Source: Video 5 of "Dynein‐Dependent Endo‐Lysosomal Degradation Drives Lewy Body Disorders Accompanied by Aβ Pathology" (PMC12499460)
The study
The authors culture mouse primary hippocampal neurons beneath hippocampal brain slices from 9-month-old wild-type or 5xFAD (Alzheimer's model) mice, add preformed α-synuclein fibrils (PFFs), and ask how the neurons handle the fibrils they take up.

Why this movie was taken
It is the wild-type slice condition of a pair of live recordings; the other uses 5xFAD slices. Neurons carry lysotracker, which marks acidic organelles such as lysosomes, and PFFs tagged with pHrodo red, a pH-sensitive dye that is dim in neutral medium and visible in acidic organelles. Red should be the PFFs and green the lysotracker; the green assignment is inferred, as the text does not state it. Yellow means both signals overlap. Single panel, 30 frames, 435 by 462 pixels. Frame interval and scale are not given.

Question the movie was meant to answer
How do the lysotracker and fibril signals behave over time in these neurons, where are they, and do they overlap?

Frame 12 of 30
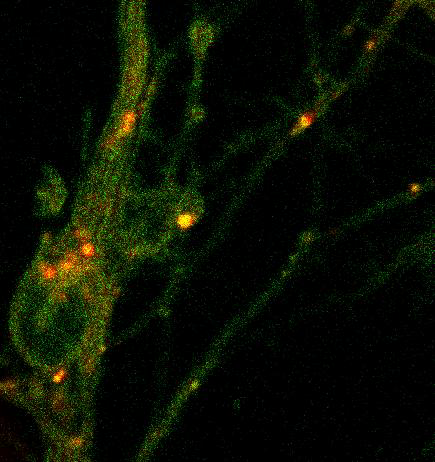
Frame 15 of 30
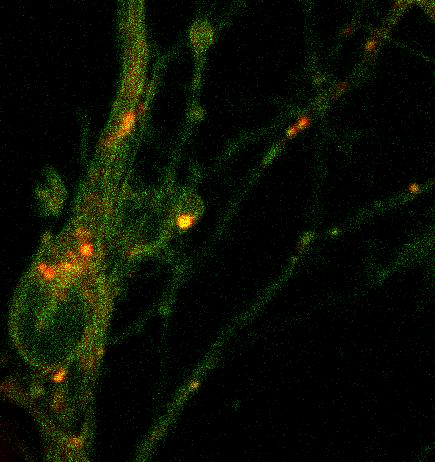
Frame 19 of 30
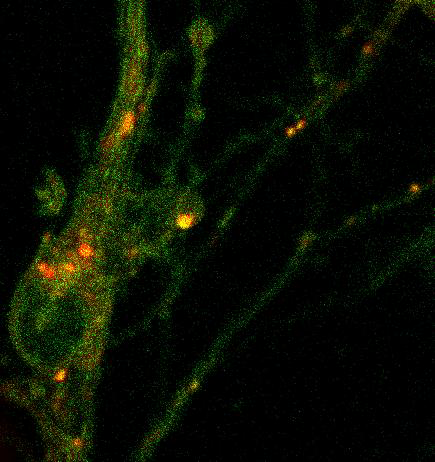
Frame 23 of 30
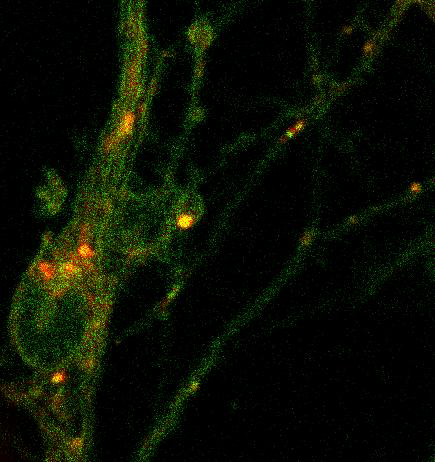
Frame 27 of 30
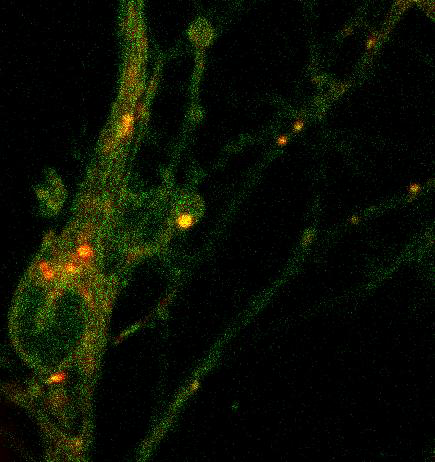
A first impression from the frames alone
A split may sort contents unequally: the departing carrier is rich in lysotracker and poor in PFF, while the pair left behind keeps most of the fibril signal. Frames show a lysotracker streak leaving the joined body while the two remaining puncta stay strongly PFF-positive. The earlier notes found that the carrier took about two-fifths of the lysotracker, but its whole track held less PFF relative to lysotracker than the pair. Averaging spreads PFF along the track but should not remove it from the summed track, so the lower ratio may be real. In other cells, lysosome tubulation and reformation remove membrane and soluble contents while bulky cargo stays behind. Inference: the neuron could recycle acidic membrane toward the soma while stiff fibrils stay in the neurite. A separate, lightly loaded organelle leaving a docked group would look the same.

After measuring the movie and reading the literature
Fibril-poor carrier is a red-channel averaging artefact
In the one split seen, the acidic carrier that leaves looks short of fibrils mainly because the movie's red channel was averaged over time; the body it left lost about half of both signals, so strong sorting is not supported.

Limits first: this is one split in one movie, without raw red data or a membrane marker, and the figure of this experiment (Fig S8) could not be opened.

The event is real. Two acidic, fibril-bearing bodies meet in a thin neurite, stay together for about five frames, and at frames 13-14 a lysotracker-positive carrier leaves for the soma edge while two puncta remain. In single frames the carrier looks green and the puncta orange, which the first reader took as sorting of membrane from fibrils.

The red channel is not a frame-by-frame record. It is averaged over about seven frames, and the average wraps round: the last red frames return towards frame 1, and frame 1 has ghosts of puncta at their final positions. Green does neither. The paired 5xFAD movie shows the same return. A fast organelle thus looks green whatever it carries. One punctum in a second neurite, if it is a single organelle, is least red while moving.

The summed track has a low ratio, 1.29 against about 2.1, and this counts against me. But the ratio runs from 0.2 to nearly 4 on the same track, so the sum is not a safe measure. An equal carrier can give 1.24 if the display had a modest black offset; without it, about 1.9. The offset is assumed, and the trend with dwell time is not significant.

What the body loses is a better measure. It loses 49% of red and 50% of green; the ratio is 2.07 for what left and 2.15 for what stayed. The red fall fits one blurred step at frame 14.75. I tested this measure with simulated carriers of known load: it returned 0.88-1.02 for equal and 0.47-0.49 for half-loaded carriers, against 0.96 in the data. Narrow windows give 0.75-0.8 in the data, but they also read an equal carrier as 0.6-0.8 because they cut off the red smear. Strong depletion is therefore unlikely; a mild one is not excluded.

That the lost red travelled with the carrier is inferred. Carrier green also falls short of the green lost, so blur or focus may hide some signal. Fission and departure of a docked organelle cannot be told apart.

The text reports only that small lysosomes and fibril puncta move. The nearest paper opened measures fibril and lysosome transport in neurons, with no partition seen in the passages read. What remains is a caution: in these two slice co-culture movies, red-green separation on moving organelles should not be read as lack of overlap.

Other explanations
1. Truly fibril-poor carrier. Strong (half the pair's ratio or less): about 4%; main-window data (0.96) do not resemble the simulated 0.47-0.49. Mild (about 0.75-0.9): about 10%; for it, low track sum and a no-offset simulation in which an equal carrier reads 0.88; against it, the main window and, in narrow windows, data at or above the equal-carrier simulation.
2. A separate organelle that docked and left. Not an alternative to equal loading but to fission: two bodies came in at frames 1-8, and three objects went on. About even with fission; cannot be told without a membrane marker.
3. Focus shift or dimming of the body, not export: about 6%. For: carrier under-recovered. Against: both channels drop together at exit, reference punctum stable.
4. Bleaching: against, whole-frame red changes about 7% and the fall is a step.

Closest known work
Nearest opened: PMC9118757, two-colour imaging of alpha-synuclein fibrils and LysoTracker in mouse cortical neurons. Same kind of assay; it measures transport, and I saw no split or partition in the passages read.
PMC10002637 (opened): autolysosome reformation in neurons, tubules drawn out and severed; no PFF ratio in the passages read.
PMC10411645 (opened): protolysosomes budding from tubules initially lack lysosomal enzymes; differs, retinal cells and no fibrils.
PMC12459091 (abstract; keyword read in a check returned only references): LRRK2-driven lysosomal tubules sorted into mobile vesicles, damaged lysosomes.
PMC4789229 (abstract only): axonal transport of fibrils.
Left as new: nothing biological; only the averaging caveat for these two movies.

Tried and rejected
Track sum as a measure of load: unsafe, ratio varies tenfold on one track. First mass balance with one neurite baseline mis-set the crossing-neurite background; redone with local baselines (21), varied windows (25), and tested by injection of known loads (40). Noise correlation in dark background: uninformative, since JPEG colour coding makes R, G and B move together (r about 0.96; lags). First-last correlation alone was confounded by slow change; replaced by the distance-from-frame-1 test (37).

